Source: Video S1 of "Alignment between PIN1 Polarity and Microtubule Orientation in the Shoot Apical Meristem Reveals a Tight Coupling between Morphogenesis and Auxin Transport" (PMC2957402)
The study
The authors image the epidermis of the Arabidopsis thaliana shoot apical meristem and ask how cortical microtubules and the auxin exporter PIN1 are arranged in its cells, using laser ablation, drugs, mutants and computer modelling to test what might orient them.

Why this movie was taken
It belongs to the experiments that alter wall stress with isoxaben, an inhibitor of cellulose synthesis. It shows surface cells of a clv3-2 mutant meristem, chosen because its top is roughly flat. Plants were grown on NPA (an auxin transport inhibitor) to prevent organ formation, then immersed in 20 µM isoxaben for 20 h on day 1 and again on day 2. The single greyscale channel is GFP-MBD (GFP fused to the MAP4 microtubule-binding domain), which labels microtubules. Single panel, 3 frames, confocal, at 20, 44 and 76 h after isoxaben treatment. No untreated frame is included, and no clock or scale bar is visible; the scale is not stated.

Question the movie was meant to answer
How do microtubule arrangement and cell size and shape behave over days when cellulose synthesis is inhibited?

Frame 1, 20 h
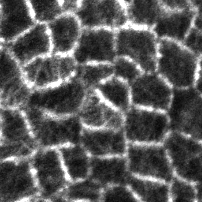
These are epidermal cells of a clv3-2 shoot meristem, a sheet glued together by shared walls and stretched by turgor pressure. From work in many plant cells, cellulose synthase complexes tend to track along cortical microtubules, so the array beneath the membrane biases the direction in which the wall is reinforced and the direction in which it yields. Isoxaben blocks cellulose synthesis; as cells keep expanding without new load-bearing fibrils, wall stress should rise. The experiment asks whether microtubules respond to that stress. NPA keeps organs from forming, and the flat top of clv3-2 reduces the influence of tissue curvature.

At 20 h the cells are still small, closely packed polygons, and several pairs share a straight partition that suggests fairly recent division. GFP-MBD lies mostly along the side walls, unevenly from one wall to the next, while most interiors are dark, probably because the optical section passes beneath the outer cortex. Where it grazes that cortex, in a few cells toward the left and centre, fine filaments cross the face, roughly parallel in some. Cortical microtubules therefore persist after this exposure, but most cells reveal no array direction yet, and without an untreated frame no change can be assigned to isoxaben.

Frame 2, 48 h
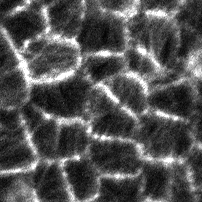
Over roughly a day, the epidermal cells keep expanding and at least one, probably two, divide, so growth continues despite isoxaben. If the scale is unchanged, most cells that can be followed now cover about 1.5 to 1.8 times their earlier area. The sheet stretches more along the short axis of the oval cell (about 1.3-fold) than across it (about 1.1-fold), so that cell becomes rounder. The broad cell two below the oval one now has a faint cross-wall, probably from a new division. Below and to one side of the small central cells, another cell is crossed by a diffuse partition that meets its neighbour's wall at a junction absent at 20 h, probably a second division.

Microtubule order has not clearly risen across the tissue. In the oval cell, GFP-MBD showed a few crosswise strands at 20 h and now shows faint filaments running roughly lengthwise, and a cell on the far side of the field has faint steep ones. The triangular central cell and the cell beside the oval one, however, show less filament contrast than before, and most other interiors remain as dark as at 20 h. Either the arrays are being rebuilt cell by cell, or the section meets a different part of each cortex. Stress in walls short of new cellulose could drive alignment, but no tissue-wide response is visible yet.

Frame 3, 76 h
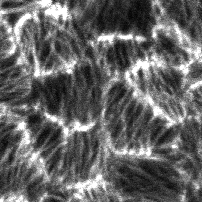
Most epidermal cells now carry dense, parallel cortical arrays, the strongest microtubule change of the series. GFP-MBD marks roughly evenly spaced strands across faces that were nearly blank before. They are more numerous and better aligned, but individually about as wide as the few filaments readable earlier, so resolvable thickening, and hence heavier bundling, is not shown. The broad cell below the former oval one has steep strands. Beneath it, one half of the divided cell has steep strands and the other slanting ones, while the large cell under the triangular one has shallow oblique strands. Order is therefore strong within cells and shared locally, but not uniform across the tissue.

The cells have also enlarged: those that can still be traced cover about 1.5 to 2 times their area in the previous frame, if scale is constant, and I see no clear new partitions, so expansion probably outpaces division, although dense strands could hide a faint wall. Growth is not simply crosswise to the strands: the triangular cell and its partner across the slanting wall expand about equally along both axes. With less new cellulose, turgor would load a weakened wall more heavily, and microtubules may align along its main stress direction. In cotyledon pavement cells, isoxaben does increase microtubule alignment (PMC3985187). A shallower section probably exposes more cortex here and could account for much of the extra strand signal, but not for the growth. Without an untreated control, or any measure of stress, the link to isoxaben remains an inference.

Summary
The shoot epidermis is a sheet of walled cells under turgor. Cellulose resists that load, and from other work, cortical microtubules guide where it is laid down. At 20 h, these isoxaben-treated cells are small polygons, with GFP-MBD mainly along the side walls and fine filaments on only a few faces. In the second frame (labelled 48 h; the background says 44 h), most traced cells cover about 1.5 to 1.8 times the area, one broad cell has a new cross-wall and a second has probably divided too. Only a few faces show faint parallel arrays, and some filaments readable at 20 h have faded. By 76 h, parallel strands cross most faces. Direction is often shared between neighbours but varies across the tissue. The best-followed cells now cover about 2 to 3 times their initial area, if the scale is constant, with no clear further divisions.

Cells deprived of new cellulose probably carry more stress in their walls, and microtubules may align along the main stress direction. In cotyledon pavement cells, isoxaben increases microtubule alignment (PMC3985187). Loss of cellulose synthase from the membrane may also free microtubules to rearrange (PMC9477734). The movie measures neither cellulose nor stress. A shallower section at 76 h could also reveal more cortex, and strand width cannot exclude this, because the strands are about as wide as the few filaments readable at 20 h.

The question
The movie answers this partly. Across all three frames, the cells enlarge and keep their neighbours. At least one, probably two, divide between the first and second, so expansion and division do not stop completely. Shape changes much less than size: cells remain polygonal and expand along both axes. The patch that can be followed stretches about 1.9-fold along one axis and 1.5-fold along the other, so the oval and broad cells become rounder, while the triangular cell and its partner keep their proportions. Microtubule arrays go from sparse or unreadable at 20 h, with no clear overall gain in the second frame, to strong alignment within most cells at 76 h. That last change is the clearest result. With no untreated frame, stress measurement or matched optical depth, the movie cannot show how much of the growth or alignment isoxaben caused.

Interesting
1. Growth is not restrained along the 76 h strands. The broad cell below the oval one widened about 1.6-fold along its short axis, parallel to its steep strands, and 1.3-fold across them; the triangular cell and its partner grew about equally both ways. Microtubules may no longer set growth direction once cellulose is depleted, or arrays that formed late may not yet have had an effect. Confidence is low to moderate, from a few hand-traced cells. Segmenting cells with and without isoxaben and comparing growth and array axes would test it.

2. Arrays seem to reorient within one cell: strands in the oval cell are crosswise at 20 h, lengthwise in the second frame, and steep and partly crossed at 76 h. Stress direction may change, or the arrays may be unstable before they align. Confidence is low to moderate, because depth differs and the cell's outline is unclear at 76 h. Hourly stacks projected from the outer cortex would test it.

3. The slanting wall beside the central triangular cell stays bright in GFP-MBD throughout, while both probable new cross-walls are faint. Microtubule density may depend on wall age or load. Confidence is low, since an older wall of the second dividing cell is just as faint, and wall tilt also matters. Adding a membrane marker and ablating a neighbour would separate these.

